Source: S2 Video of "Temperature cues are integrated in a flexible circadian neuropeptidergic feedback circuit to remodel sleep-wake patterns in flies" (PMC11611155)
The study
The authors combine an electron microscopy connectome, genetics, calcium imaging and sleep recording in adult flies to study how temperature-sensing neurons and circadian neurons communicate, centred on the lateral posterior neurons (LPNs).

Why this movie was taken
It tests the functional link from anterior cells (ACs, heat-sensing neurons labelled by the Ppk driver) to LPNs. Live flies were imaged by two-photon microscopy through a head window. LPN-spGal4 drives the calcium sensor GCaMP6s, shown in false colour (presumably dark blue low, brighter colours high; no colour bar). CsChrimson.tdTomato is a channel opened by red light (630 nm LED). Bottom left: control with LexAop-CsChrimson but no LexA driver. Bottom right: Ppk-LexA drives CsChrimson. Dotted outlines appear to mark LPN cell bodies. Top: still brain drawing with unlabelled green neurons, probably LPNs, and a dashed box, probably the imaged region. Acquisition was about 0.9 Hz (1.1 s intervals). No clock or scale bar is visible; light timing is not given.

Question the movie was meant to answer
Does the calcium signal in LPN cell bodies change with red light, and does this differ between the two genotypes?

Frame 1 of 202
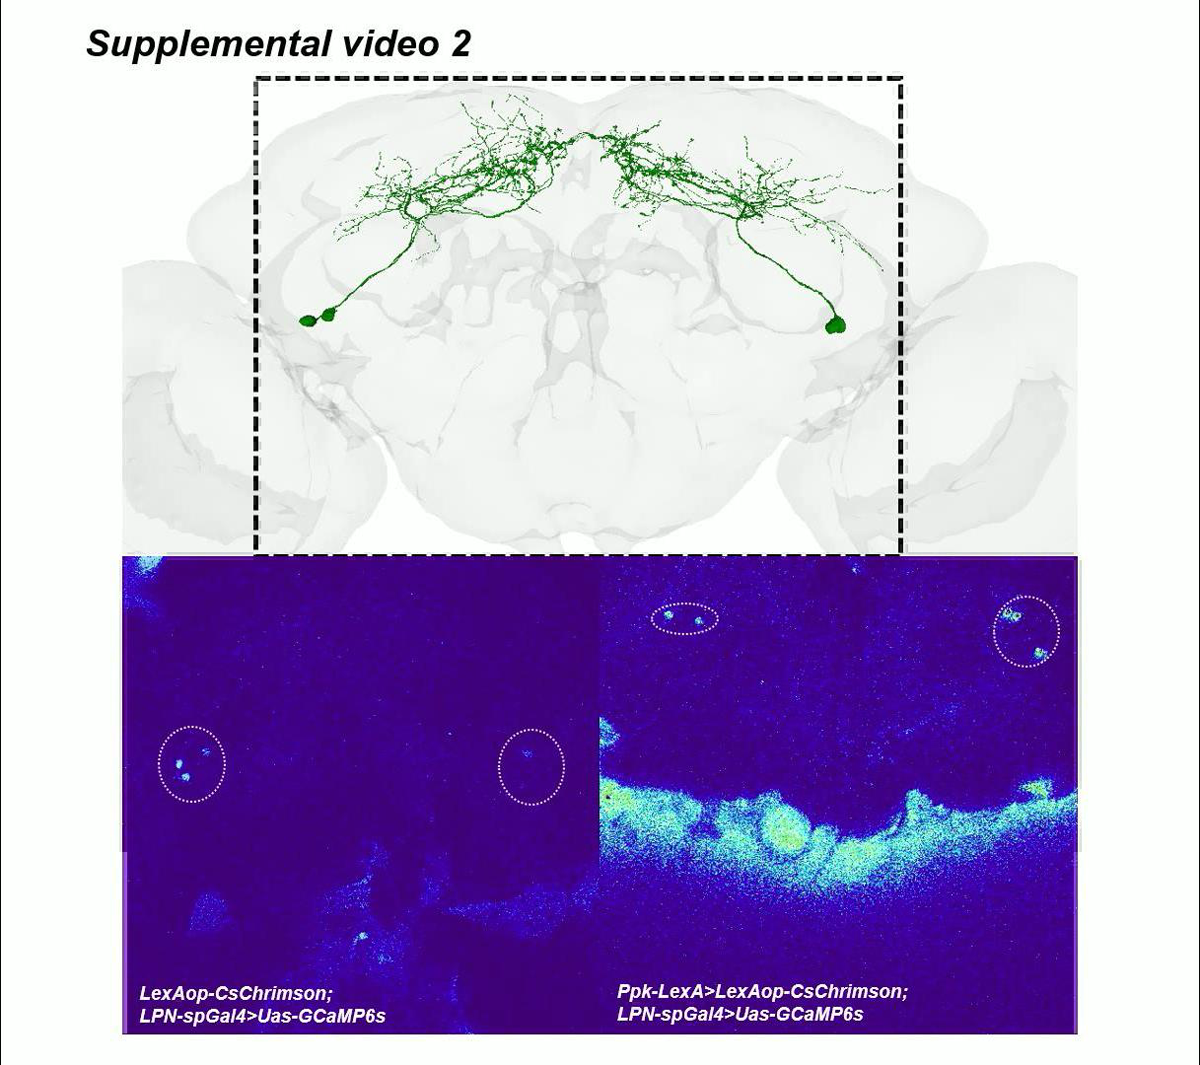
LPNs are clock neurons, known from other work to number three per hemisphere (PMC12084497); the drawing shows their probable anatomy, lateral cell bodies sending neurites into a dense dorsal arbor. ACs are warm-activated internal thermosensors in which the cation channel TrpA1 is needed for warmth avoidance (PMC5666710), and a connectome study reports direct AC inputs to LPNs (PMC11621569). If ACs excite LPNs, AC firing should depolarise them, open their voltage-gated calcium channels and brighten GCaMP6s in their cell bodies. Here red light replaces heat: CsChrimson lets cations into the Ppk-labelled cells. Without a LexA driver the control should make little or no channel, so it reveals responses to the light itself, such as through vision.

At the start, LPNs in the two flies differ in GCaMP6s signal, probably resting calcium multiplied by sensor level, although the light state is not marked. The control shows three somata on one side and one very faint soma on the other; the Ppk-LexA fly shows two and three. Two neighbouring Ppk-LexA somata look ring-like. Their dark centres could be nuclei that exclude the sensor, but a very bright spot in nearby tissue has the same dark core, so they may instead be signal at the top of the display that compression has darkened. Those two cells may therefore already be near saturation. The broad bright band lies outside the outlined LPNs and is probably autofluorescent tissue.

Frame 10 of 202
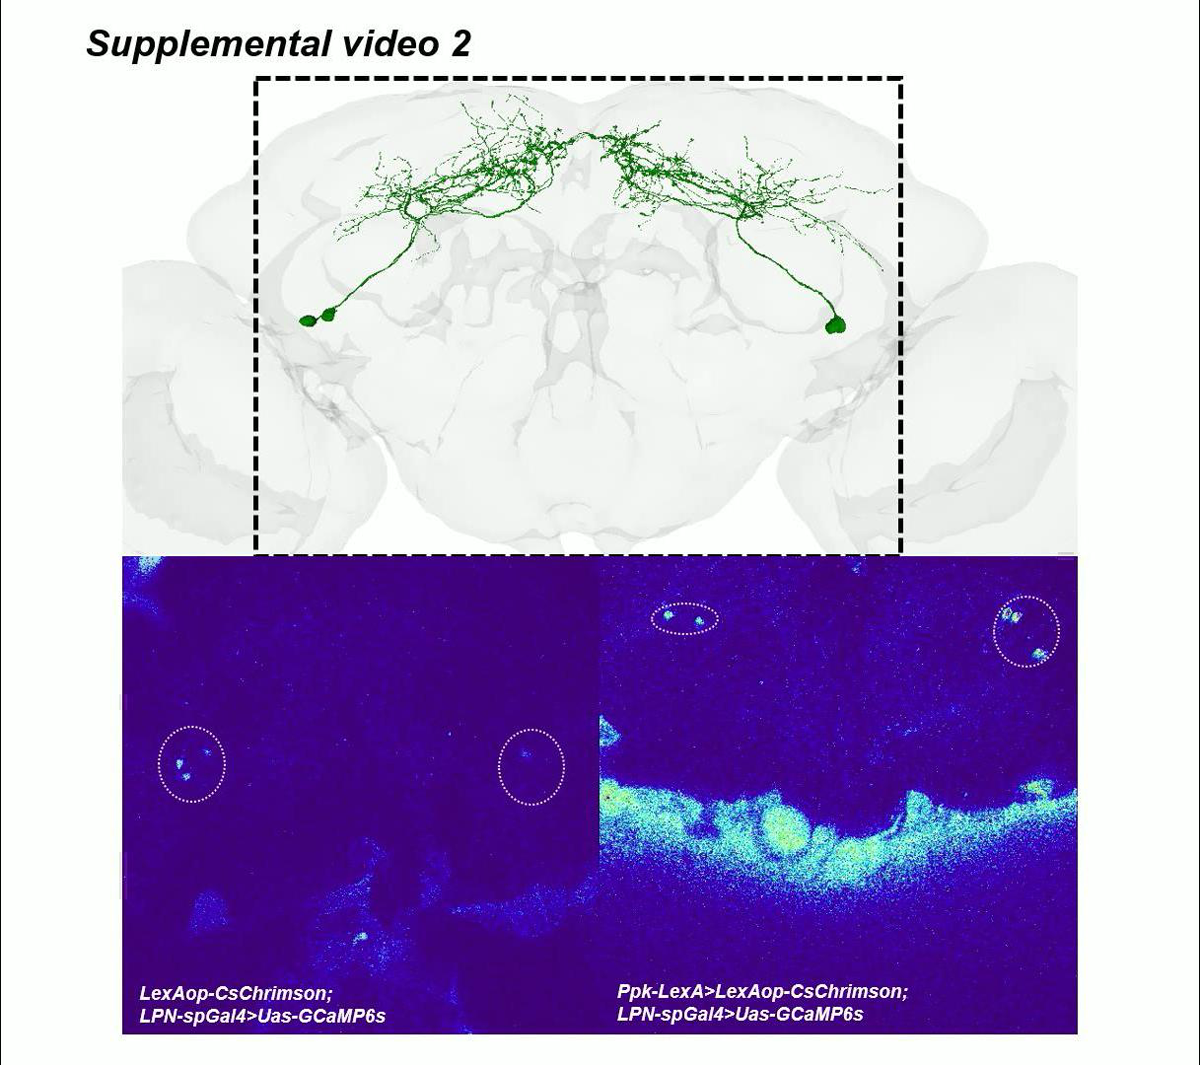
LPNs in both flies hold their somatic calcium roughly steady over this interval, which is a single acquisition step of about 1 s because each acquisition is held for nine or ten movie frames. The Ppk-LexA somata keep GCaMP6s close to their starting level. In the control, the pair dims a little, and the single soma on the fainter side stays barely detectable.

This does not mean that the LPNs are silent. GCaMP6s decays over roughly a second or more, and a soma reports spiking only indirectly, so low tonic firing could give the same signal. Two acquisitions are also too few to define a baseline. The likeliest reading is a pre-stimulus period in which ACs are not being driven by light, but with no light marker, a stimulus that has not yet moved somatic calcium cannot be excluded.

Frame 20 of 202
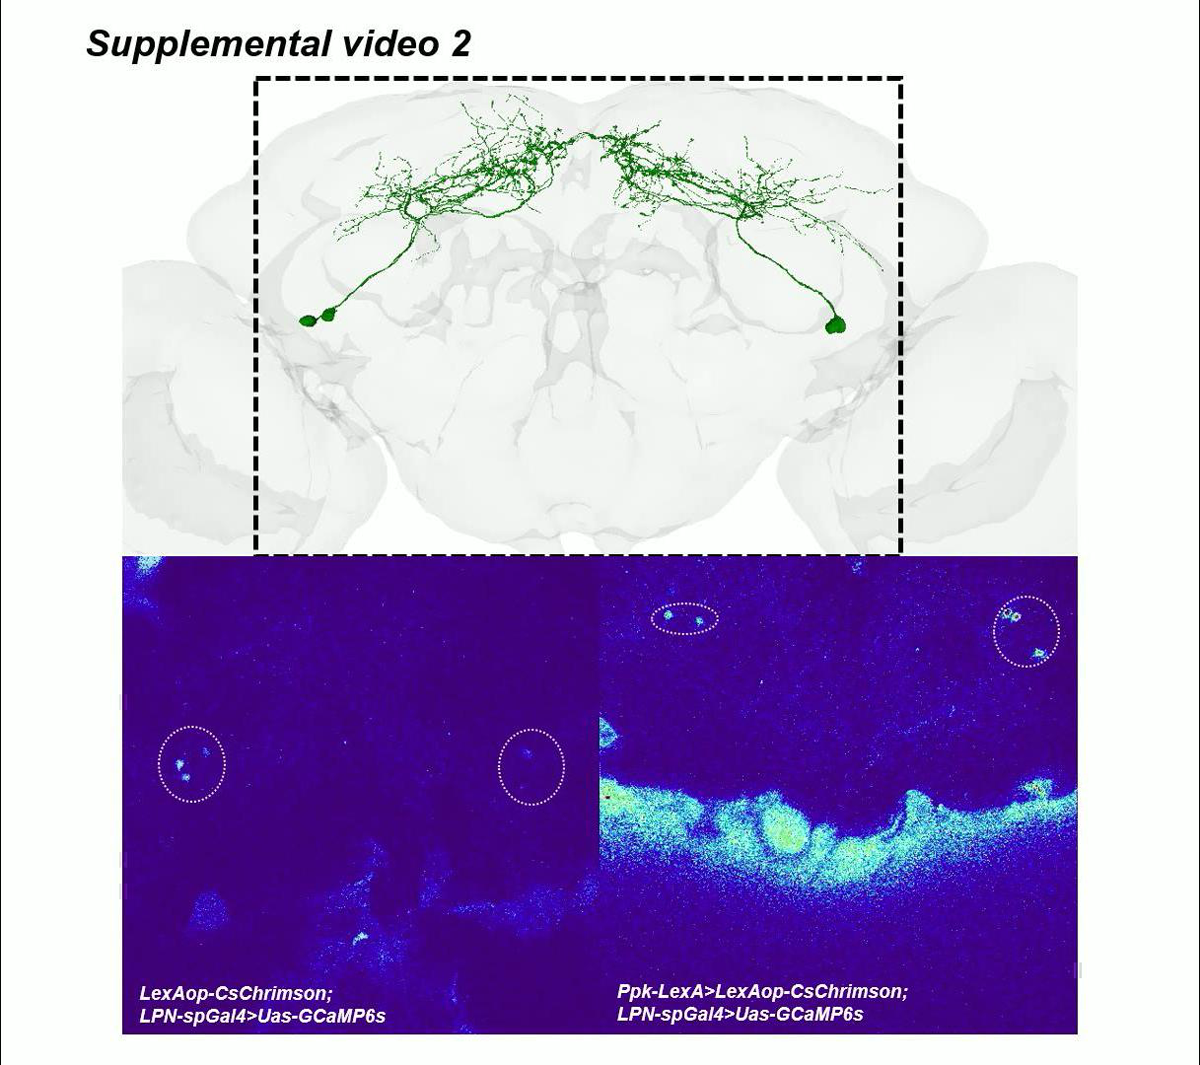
LPNs in both genotypes remain near their resting level, with no sign that strong AC drive has reached them. The same somata stay visible in both flies, and their small brightness differences are no larger than flicker. Two neighbouring Ppk-LexA somata still look ring-like. This need not mean low calcium around a dim nucleus, because signal at the top of the display can look dark in this compressed movie.

The baseline now holds three acquisitions, about 2 s. Strong excitation of LPNs would probably begin to raise somatic GCaMP6s within that time, so the simplest reading is still that the red light has not come on. A weak or slow input, or one confined to the LPN neurites, could escape detection in the cell bodies.

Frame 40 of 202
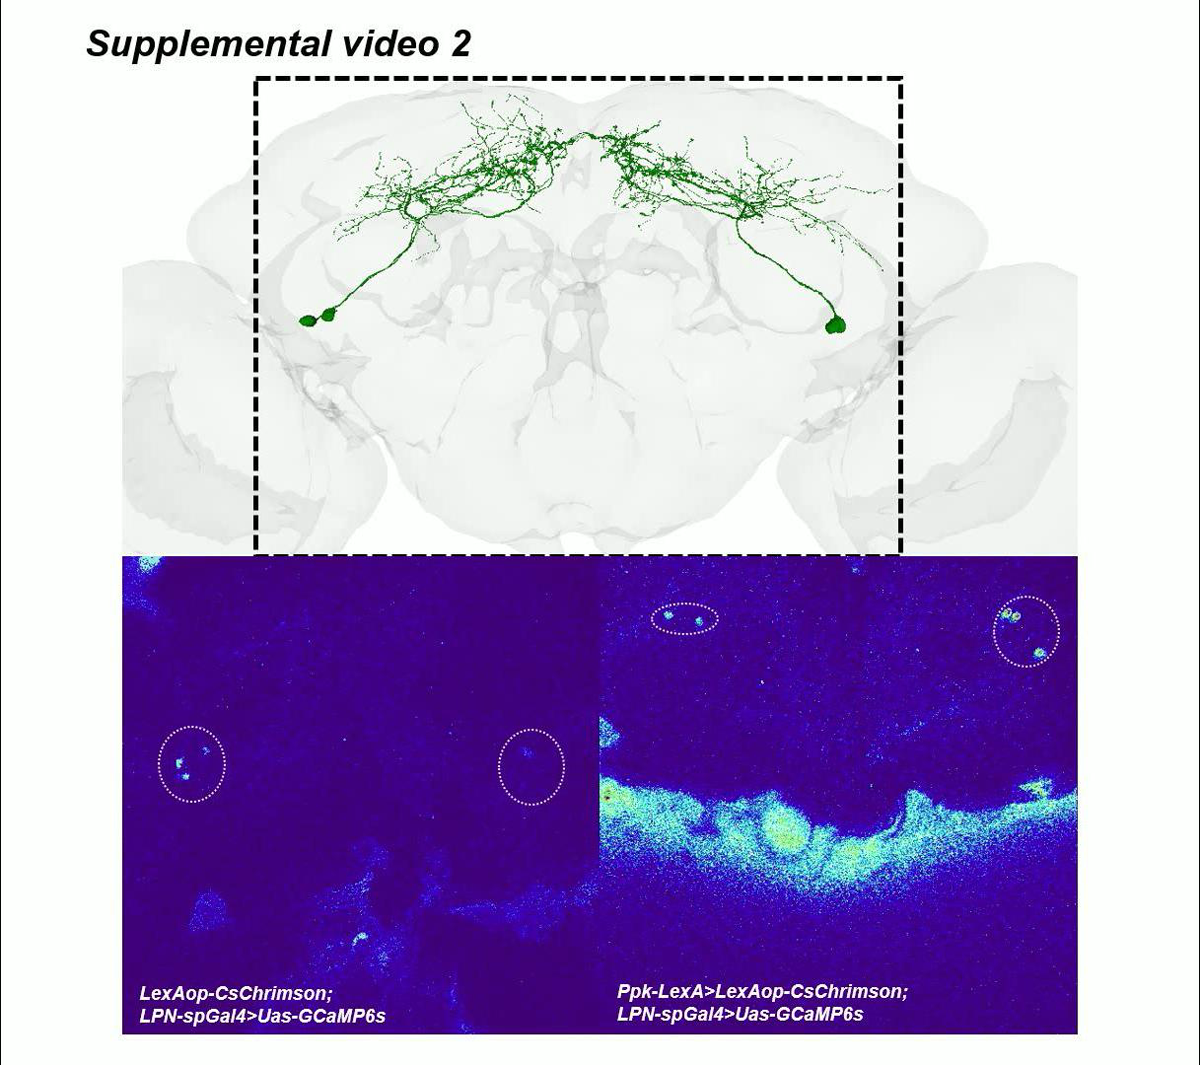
The clearest change in this interval is a brief gain in the control LPNs: the brighter pair rises for one acquisition, by roughly a third and a half on the display, and is back to its earlier level by the end. No lamp signal is present, so this is spontaneous activity, noise or a small focal shift, and it sets the size of wander to expect from single cells.

The Ppk-LexA LPNs show no real gain. In the group of three, one ring-like soma dipped and has returned to about its starting level, its neighbour and the third cell hold, and the pair on the other side stays at baseline. Driven LPNs would be expected to rise together and to stay up, so there is no sign yet that ACs are exciting them.

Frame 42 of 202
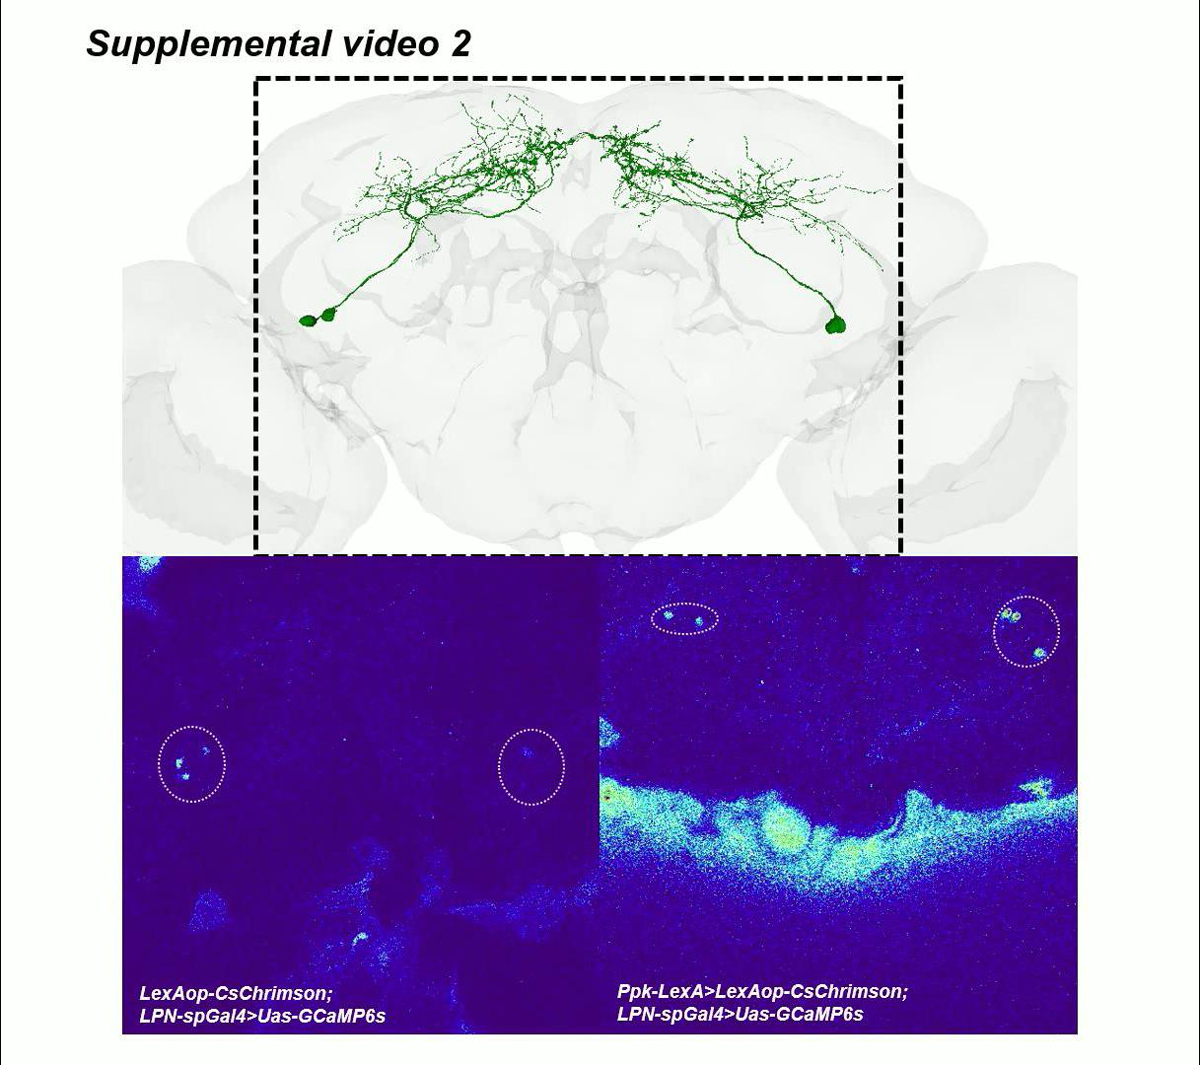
The LPNs cannot have changed between these two frames, because both show the same acquisition, drawn more sharply in the second. Somatic GCaMP6s in the Ppk-LexA group of three, the opposite pair and the control cells is therefore one measurement at resting level, not two.

The interval neither supports nor weakens AC excitation. The five acquisitions so far, about 5 s, still give no sign of a sustained rise in either fly.

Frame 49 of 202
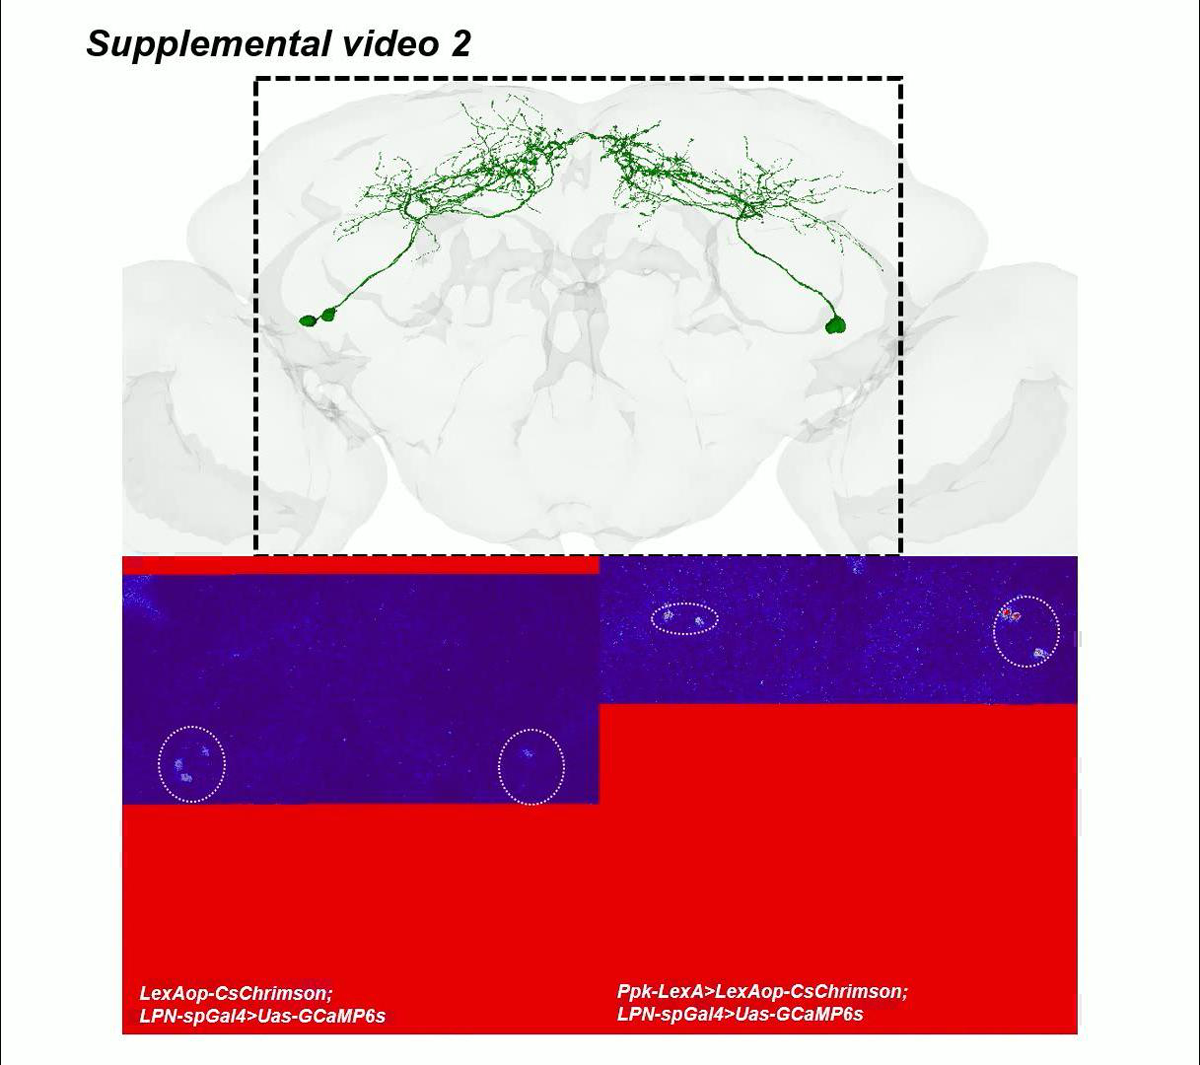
The red light has almost certainly come on since the previous frame, within about one acquisition, so CsChrimson in the Ppk-labelled cells should now be letting cations in and driving ACs to fire. The evidence is optical: sharp-edged saturated bands span both flies, as expected if LED light reaches the detector during part of each scan. They report the lamp, not calcium.

LPNs may be starting to respond, but in both flies. In the Ppk-LexA fly, the two neighbouring ring-like somata now show their cores at the top of the GCaMP6s scale, and the core of at least one is larger than before. These centres were probably already near the top, and the display palette is distorted in every soma of both flies in this frame, so the jump looks bigger than it is. Their companion and the opposite pair show no clear gain. In the control, the lone faint soma becomes easier to see, at more than its baseline level, while the brightest cell of the other group dims. Without a driver, that lone cell's gain would not come from ACs.

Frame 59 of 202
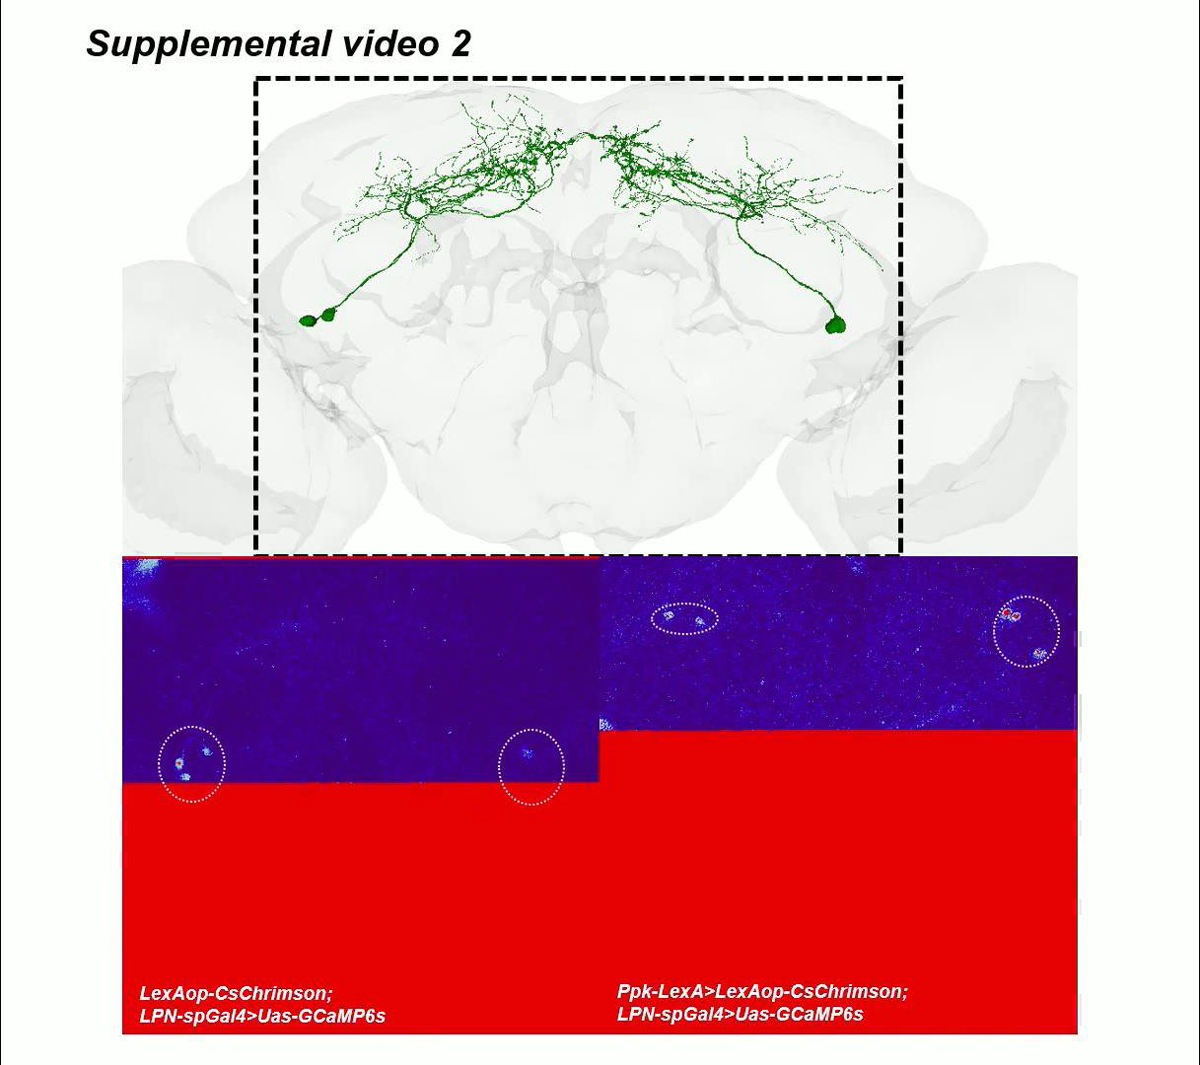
LPNs in the control fly now clearly brighten under red light. All three cells of its group gain, nearly doubling from the previous frame; two exceed their pre-light range and the brightest, which had just dimmed, returns to the upper end of its range with a core near the top of the scale. The lone cell opposite also stays above its baseline. Without a LexA driver, ACs should not be driven, so this could be a visual or arousal response, leaky channel expression, spontaneous activity or a lamp effect on detection. Tissue at the edge of the same brain keeps its brightness, so a focus change is not an obvious cause.

In the Ppk-LexA fly, the two neighbouring somata keep their cores at the top of the scale, while their companion and the opposite pair remain close to previous levels. The response expected of AC excitation is therefore not specific to the genotype at this point.

